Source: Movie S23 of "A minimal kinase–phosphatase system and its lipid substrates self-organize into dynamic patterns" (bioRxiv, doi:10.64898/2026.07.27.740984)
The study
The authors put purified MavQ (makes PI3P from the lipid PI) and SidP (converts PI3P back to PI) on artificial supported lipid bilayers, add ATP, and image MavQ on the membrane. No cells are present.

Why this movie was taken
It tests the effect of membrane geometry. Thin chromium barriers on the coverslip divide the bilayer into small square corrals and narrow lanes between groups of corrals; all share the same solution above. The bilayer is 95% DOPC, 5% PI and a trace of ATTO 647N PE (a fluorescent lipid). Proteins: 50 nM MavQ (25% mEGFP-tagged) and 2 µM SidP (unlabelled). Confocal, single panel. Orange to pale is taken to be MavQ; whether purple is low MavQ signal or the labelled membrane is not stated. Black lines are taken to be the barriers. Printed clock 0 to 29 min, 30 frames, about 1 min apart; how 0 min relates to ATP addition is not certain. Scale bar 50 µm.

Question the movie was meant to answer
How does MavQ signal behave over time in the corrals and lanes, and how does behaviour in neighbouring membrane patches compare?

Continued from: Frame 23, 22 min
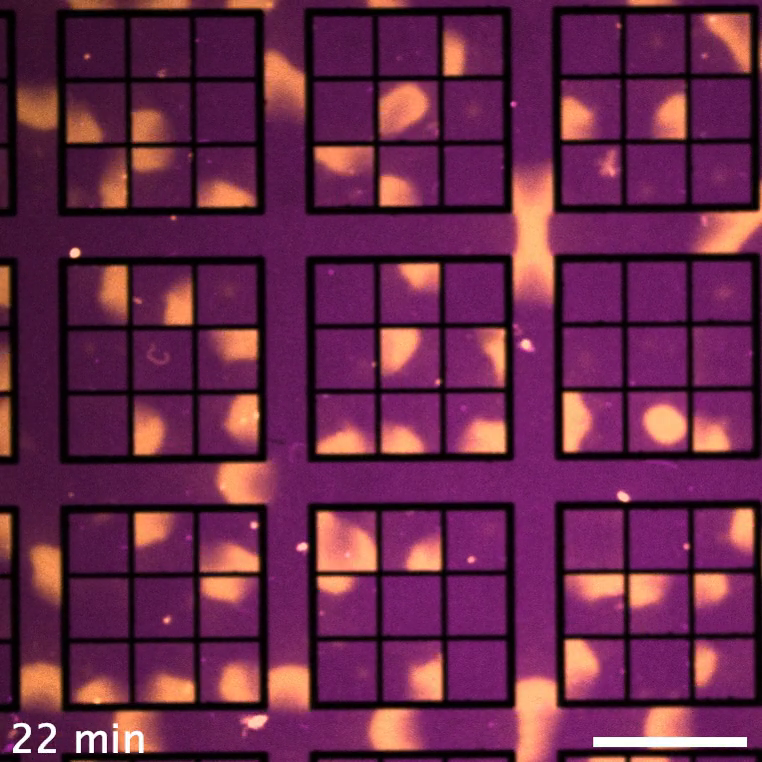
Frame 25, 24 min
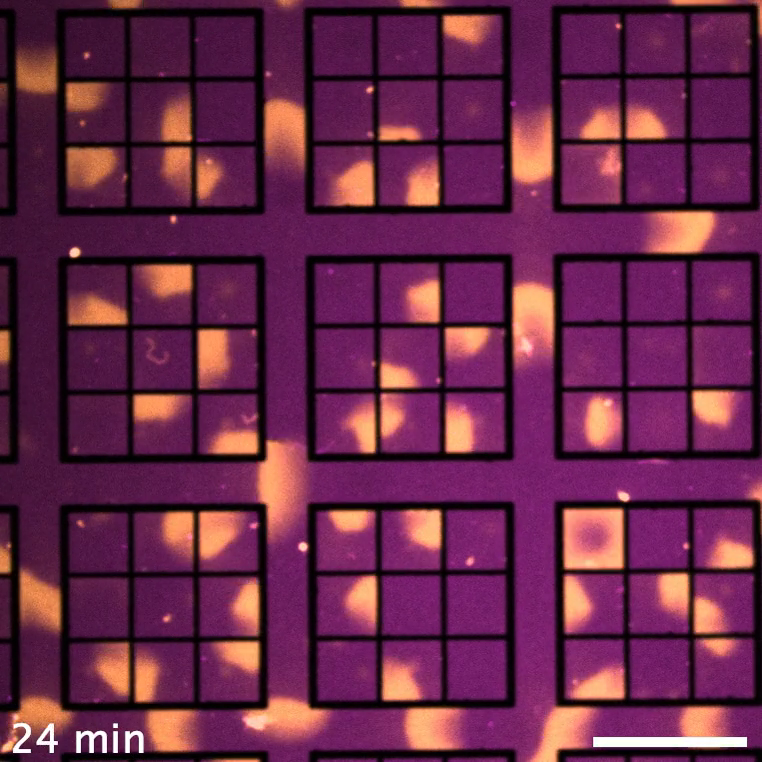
MavQ waves at lane crossings spread wherever unconverted membrane opens up. One lane wave enters a crossing soft edge first and fans out into a tall crescent reaching into both perpendicular lanes, while its sharp rear stays near the lane mouth. The two waves born from the earlier collision separate fully and move apart at roughly 8 µm/min, each leaving a sharp trailing edge, probably where SidP clears PI3P.

Losses resume after the quiet stretch. One free oval vanishes within a minute, and a corner domain shrinks to a sliver and then disappears, so walls help MavQ persist without guaranteeing it. Another oval survives as a thin band on a wall, while a wall domain moves inward as an oval. One faint, even corral brightens and opens a dim centre, as in earlier startups; another begins to fill.

At least three counter-rotating pairs become face-to-face across shared barriers, which favours local coupling, though similar periods could also maintain this pairing.

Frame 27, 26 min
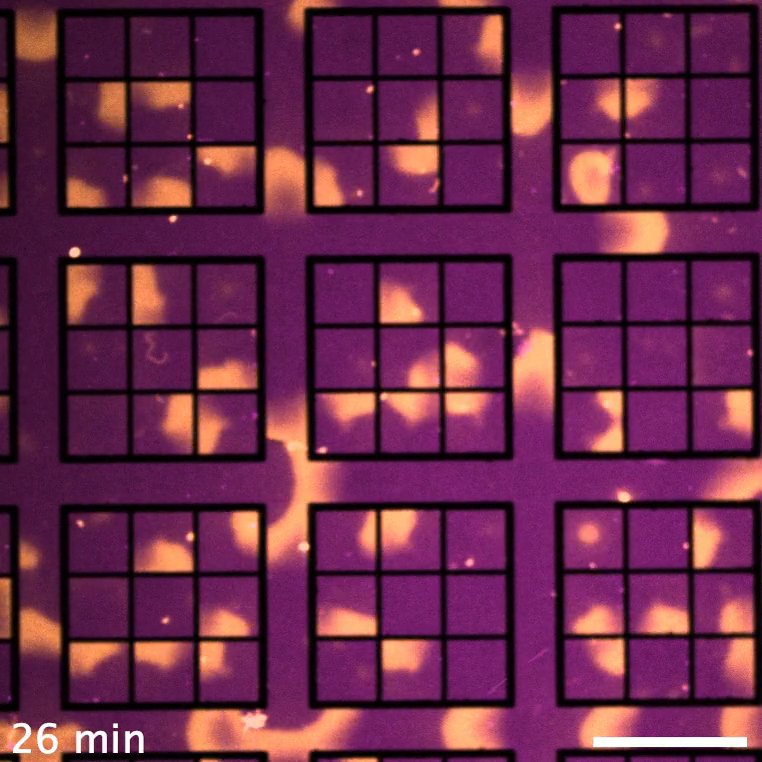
MavQ's lane wave continues straight ahead while also branching sideways. The crescent at the crossing becomes three arms, in both perpendicular lanes and the lane opposite its entry. Its sharp rear bows into the crossing as soft fronts advance, probably because SidP clears PI3P behind while MavQ recruits onto PI-rich membrane ahead.

The two startups diverge slightly. The ring from 24 min becomes a central disc by 25 min, then shrinks to a small spot, a likely failing start. The filling corral opens a dim centre by 25 min, then becomes an oval whose centre is still depleted.

Wall contact again favours survival: the thin band rounds a corner and expands up the next wall. Another oval reaches a wall but begins pinching into two corner domains.

Every fully visible active corral retains some MavQ. Several mirror pairs stay matched, yet two same-handed pairs also meet and pass at barriers, so coupling remains plausible but unproven.

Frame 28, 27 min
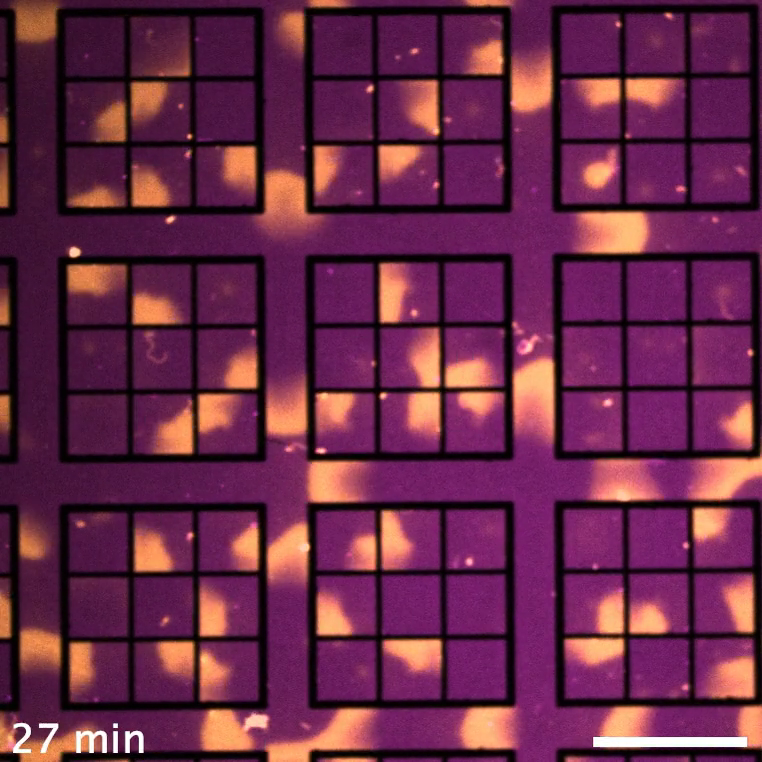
MavQ's crescent at the lane crossing has become three independent waves. Each occupies its own lane with a soft front outward and a sharp rear facing the cleared crossing. SidP has probably emptied the junction of PI3P while MavQ recruits onto PI-rich membrane ahead, so branching multiplies waves much as collision removes them.

The likely failing start has indeed failed: its small central spot is gone. The oval that pinched into two corner domains has also vanished within the minute, so division into small pieces can outweigh wall contact, probably because each falls below the size self-recruitment needs. The newer start, ring-like at 26 min, has shrunk to a compact spot that may follow.

A faint fill, stronger toward one corner, begins in a previously quiet corral. MavQ also appears in a lane ahead of an approaching wave, apparently a new ignition rather than a branch. Two more counter-rotating pairs meet or pass at shared barriers, so coupling remains plausible but unproven.

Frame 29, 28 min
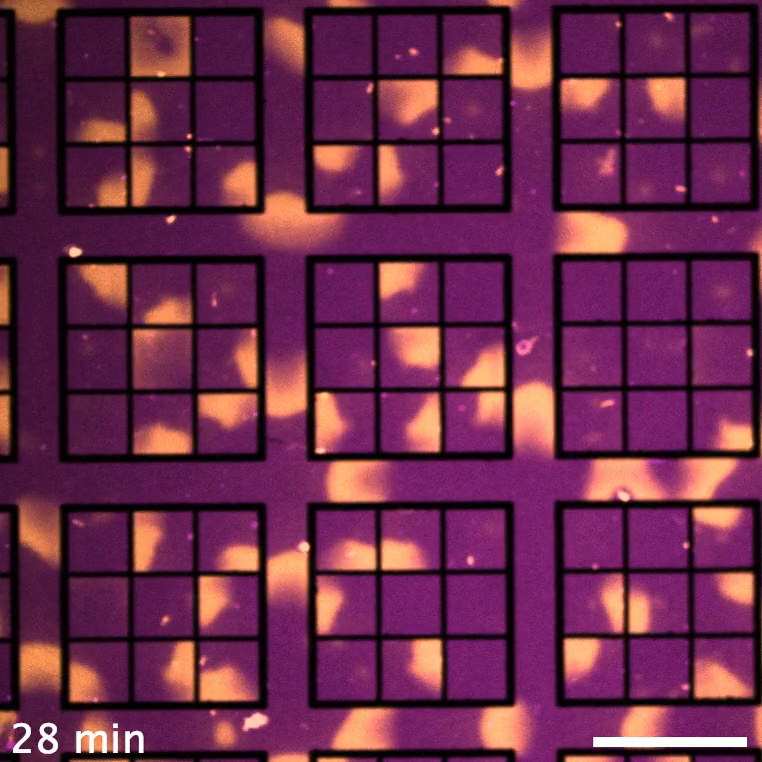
MavQ's lane geometry rule repeats at a second crossing, where a wave that entered soft edge first fans into a broad dome reaching toward both side lanes, its sharp rear following. The three waves born from the earlier crossing run outward at about 6 µm/min each, sharp edges behind, as expected if SidP clears PI3P behind a MavQ front moving onto PI-rich membrane. The newly ignited lane domain has brightened and broadened, almost meeting the oncoming wave; another lane domain shrinks to a small spot.

In the corrals, the uneven faint fill becomes nearly full with a dim centre within a minute, so a lopsided start still enters the usual program. A second quiet corral begins filling, also unevenly. The compact spot left by the newer start is gone, so that start failed too; small size again precedes loss.

One counter-rotating pair separates symmetrically from a shared barrier while another meets across one, and a same-handed pair passes. Coupling remains plausible but unproven.

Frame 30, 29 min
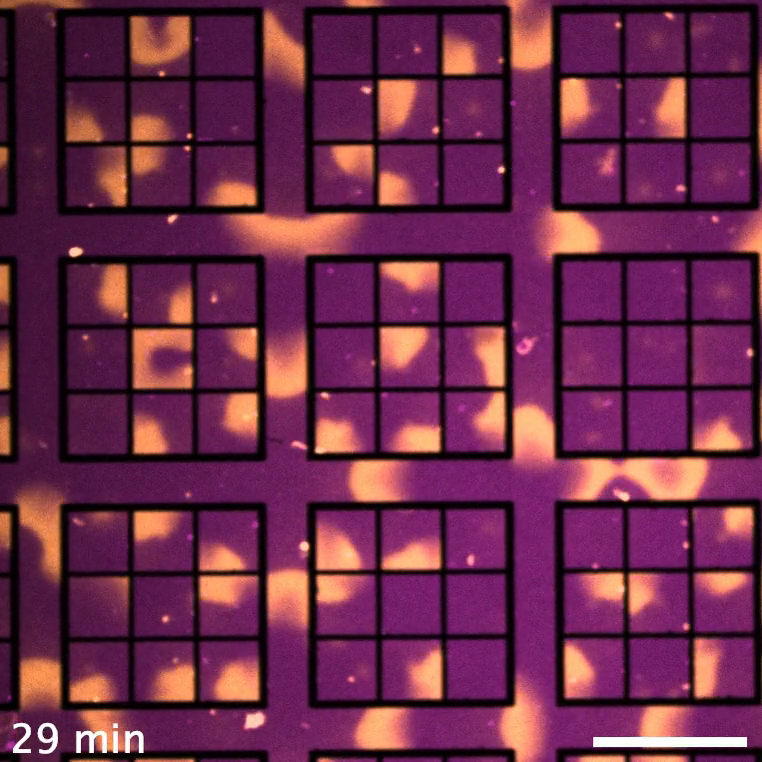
MavQ completes another round of startups, and this last interval shows no domain loss in a fully visible corral. The nearly full corral opens to a U along three walls. The unevenly filling one becomes a bright ring, already breached at one wall, within a minute. SidP probably clears the centre as MavQ recruitment peaks, so a lopsided start again converges on the usual program. Another quiet corral begins filling from one corner.

In the lanes, the dome at the second crossing stretches into a crescent reaching into both side lanes, its rear bowing inward. The new lane domain fuses with the oncoming wave along one barrier; the recording ends before any annihilation could show. The small lane spot is gone.

One counter-rotating pair separates symmetrically from a shared barrier; two more counter-rotating pairs meet across theirs, as do two same-handed pairs. Small patches mostly turn MavQ waves into rotors, while open lanes let them travel, branch and collide. Each corral starts at its own time, but handedness is not entirely its own: of 29 pairs of rotors sharing a thin barrier, 20 have counter-rotated, against about 15 expected by chance, with no clear bias across the wide lanes. That favours a weak local influence between touching patches, although its route is unknown.

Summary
MavQ uses ATP to turn PI into PI3P, and SidP reverses this. MavQ is probably recruited by its own product, so patches amplify themselves until SidP clears them; neither PI3P nor SidP was imaged here. At 0 min MavQ already formed domains in the lanes and about 20 of the 81 fully visible corrals. By 2 min corral domains were circling along the walls in either direction, about once per eight minutes. Quiet corrals kept igniting at scattered times, then usually ran through fill, depleted centre, corners or ring, and one compact domain within roughly two to three minutes. Some starts failed, and older domains also died, often after shrinking. Losses matched or exceeded starts around 12 min, yet about 40 corrals were active by 29 min. In the lanes, MavQ waves travelled at roughly 5–8 µm/min, split at crossings (14, 24–27 min), and fused head-on, vanishing in straight lanes (6–8 and 16–18 min) but turning sideways at a crossing (20–22 min).

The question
The movie answers this partly. It clearly shows that geometry shapes the pattern: corrals mostly hold one rotating MavQ domain, or stay quiet, while lanes carry travelling, branching and colliding waves (0, 8, 16, 24 and 29 min). Neighbouring corrals clearly keep different states and start times, so the shared solution does not synchronise the whole field. They do not look fully independent, however. Of 29 pairs of rotors sharing a thin barrier, 20 turn in opposite directions, against about 15 expected if handedness were shuffled; pairs separated by a wide lane show no clear bias (7 of 16, about 6 expected). Only about half of the counter-rotating neighbours stay near mirror phase, and same-handed neighbours occur too, so any coupling is local and weak. One-minute sampling, a single recording and no direct test of barrier leakage limit the answer.

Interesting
1. Mirror-image neighbours. One pair faces across its barrier at 8, 16 and 24 min and remains close to mirrored at 29 min, although one member started after 0 min. Local enzyme exchange through solution could couple such pairs; leakage or similar periods could also explain it. Confidence: moderate that touching corrals counter-rotate more than chance, low for the mechanism. Test: repeat the handedness and phase statistics in more recordings, vary barrier width, stir the solution, and check leakage by photobleaching the labelled lipid.

2. Soft fronts and sharp rears. In lane waves the leading edge is about 5–10 µm wide and the trailing edge about 2–3 µm, so MavQ accumulates gradually and leaves abruptly. In the study's companion recordings, SidP and a PI3P probe both travel within MavQ patterns, so clearance is probably not simply SidP arriving in an empty rear. Confidence: high for the shape, low for the mechanism. Test: image labelled SidP, a PI3P probe and MavQ together in corrals, faster, while varying SidP.

3. A quiet state beside active ones. Corrals sharing one solution can stay quiet, ignite or go out. Domains covering less than about 15% of a corral were gone a minute later about one time in five, larger ones less than one time in fifty; wall contact gave at best partial protection. This suggests a threshold patch size. Confidence: moderate. Test: vary corral size and MavQ concentration, or seed PI3P patches of defined size.

